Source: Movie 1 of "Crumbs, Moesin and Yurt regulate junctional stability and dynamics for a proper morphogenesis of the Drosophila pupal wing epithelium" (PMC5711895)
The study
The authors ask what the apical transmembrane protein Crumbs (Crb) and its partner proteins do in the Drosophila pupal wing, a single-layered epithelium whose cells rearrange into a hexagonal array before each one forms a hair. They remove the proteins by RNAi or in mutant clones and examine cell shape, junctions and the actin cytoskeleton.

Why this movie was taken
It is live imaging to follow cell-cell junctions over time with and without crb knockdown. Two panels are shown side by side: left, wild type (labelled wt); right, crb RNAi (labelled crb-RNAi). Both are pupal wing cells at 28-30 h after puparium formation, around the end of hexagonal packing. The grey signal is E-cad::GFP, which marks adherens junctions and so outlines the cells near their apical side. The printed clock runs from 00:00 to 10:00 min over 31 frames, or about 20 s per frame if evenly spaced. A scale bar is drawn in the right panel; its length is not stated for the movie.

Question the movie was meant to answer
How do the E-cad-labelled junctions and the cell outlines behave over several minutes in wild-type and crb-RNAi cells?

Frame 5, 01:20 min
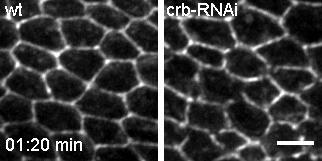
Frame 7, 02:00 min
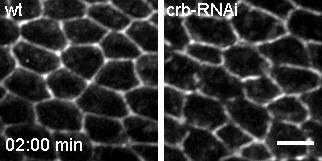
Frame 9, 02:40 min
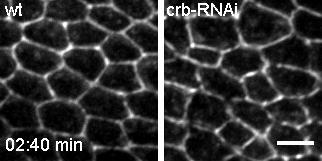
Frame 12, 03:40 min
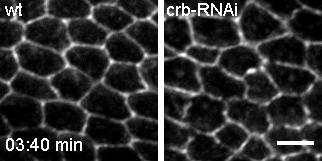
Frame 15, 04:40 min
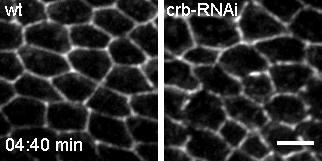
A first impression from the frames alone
Many gaps begin beside a vertex rather than in the middle of a border. Seen: several of the clearest gaps leave a sharp free end pointing at a vertex, while the rest of that border stays continuous (for example 02:00, 04:20-05:20, 05:20-07:40, 07:20). The notes stress border-by-border independence but not where on a border failure starts. Inference: without Crb the link between bicellular belt and tricellular vertex may be the weak point, where pulling forces converge, or E-cadherin may be cleared there preferentially. This is a pattern judged by eye in a few borders, and mid-border spotting also occurs.

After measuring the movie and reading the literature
Without Crumbs, junction gaps often begin near corners
In one filmed fly wing with Crumbs knocked down, 40 of 87 new breaks in the E-cadherin belt began near a cell corner, more than the 23 expected by chance, but 47 began nearer mid-side, so this is a bias and not a rule.

The belt of E-cadherin joining pupal wing cells breaks up when Crumbs is knocked down. The first reader thought many breaks begin beside a cell corner.

What limits the claim comes first. There is one crb-RNAi wing and no second movie of it. Most breaks are not beside corners: 326 of 513 detections and 47 of 87 new breaks lie in the middle half of a border, and only 12 of 37 borders broke mainly near their ends. Once vertex blur is set aside, the gap fraction in the end quarters is 1.15-1.5 times that of the middle, and the lower figures include no effect. In Movie 2, without crb cells, the rare dips are also 25-35% corner-side, so the bias may not belong to Crumbs.

Within this movie the bias still stands. The examples are visible. Of 87 new breaks 40 began near a corner, and of the 52 lasting two frames or more, 29 did; the wild-type panel gave 9 of 57 and 3 of 32. I erased random stretches from wild-type borders, measured them the same way and matched them to the real breaks in width and border length: chance predicts about 23 of 87 and 11 of 52. This is a stricter null than my first one. No single border drives the result, nor do segmentation settings or a dim patch. The corner itself keeps E-cadherin at 38 of 40 such onsets.

The cause is untested. Borders had usually lengthened when a break appeared near a corner (29 of 39), but also when it appeared mid-border (28 of 46), against 51% of all frames. Stretch therefore fits the authors' account of when gaps form and does not explain where. No force, z-stack or tricellular marker separates tension from local removal or loss of focus.

The paper reports the gaps and, in what I read, never says where they begin. Its pictures partly show it: Fig 4d's contact opens beside one vertex, and Figs 3h, 6i, 7k and 7n show bars parted at or beside corners, some with the corner empty. Fig S3 follows perimeters, not gaps. The nearest outside result is the Fimbrin mutant, with E-cadherin gaps at 21% of three-cell corners; Sidekick mutants are similar. What is left as new is a modest counted excess of breaks beside corners in one crb-RNAi wing. Scoring several crb and yurt wings with a Sidekick co-label would settle it.

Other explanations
1) No positional preference, eye drawn to free ends: onsets argue against, but gap-pixel ratio spans 1 at 3 px exclusion, borders split evenly and Movie 2 dips are 25-35% near vertices. About 25%. 2) Bright vertices make an ordinary nearby dip look like a break: wt vertices are at least as bright yet Movie 1 wt dips sit mid-border; Movie 2 says otherwise. Contributes, 20%. 3) Belt leaving the focal plane beside vertices: the live z-depth was not found and no z-data exist for the movie. Against: skew without the dim patch; fixed 2-6-slice projections show gaps that also lack F-actin and Myo2; Fig S2 orthogonal views show E-cad still apical in crbRNAi, though too coarse to exclude sub-micron undulation. 15%. 4) Segmentation misplacing vertices: unchanged across settings, and random synthetic gaps reproduce only about half the skew. 7%. 5) Local E-cad removal near tricellular junctions: no evidence either way. 15%. These overlap and do not sum to 1.

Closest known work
Nearest result outside the source: PMC11888364 (opened; Fimbrin preprint): E-cad gaps at 21% of 3-cell junctions in mutants v 3% wt in embryos. Same: adhesion failing at corners. Differs: gene, tissue, and gaps scored at the vertex. PMC6894751 (opened; Sidekick): apical gaps depleted of E-cad where 4 or more cells meet, tied to rearrangement. PMC10399776 (opened; Canoe): gaps at junctions under high force. PMC4718732 (opened; Crb FERM-motif mutant, amnioserosa): belt fragmentation, no vertex location in passages read. PMC3817131 (opened; elongating contacts): no vertex bias in passages read. PMC5711895 (source, opened): same gaps, position not analysed. PMC8559527: tried, not open, unread. Left as new: the counted, modest excess of gap onsets beside, not at, vertices in crb-RNAi wing. Searches 23-25, 30, 31 found no such count.

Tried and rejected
Earlier nulls were too generous to the finding: a check was diluted by natural dips, a check (2%) used over-wide gaps, a check (5-12%) gaps wider than onsets; the matched null of a check (26%, 22%) is used. Near-vertex gaps last longer: rejected (3.9 v 3.9 frames). Stretch specific to near-vertex onsets: rejected (29 of 39 v 28 of 46). Most borders fail mainly at their ends: rejected (12 of 37). Drift, dim patch and segmentation as full explanations: rejected. Microns not used: Movie 1's bar is unlabelled.

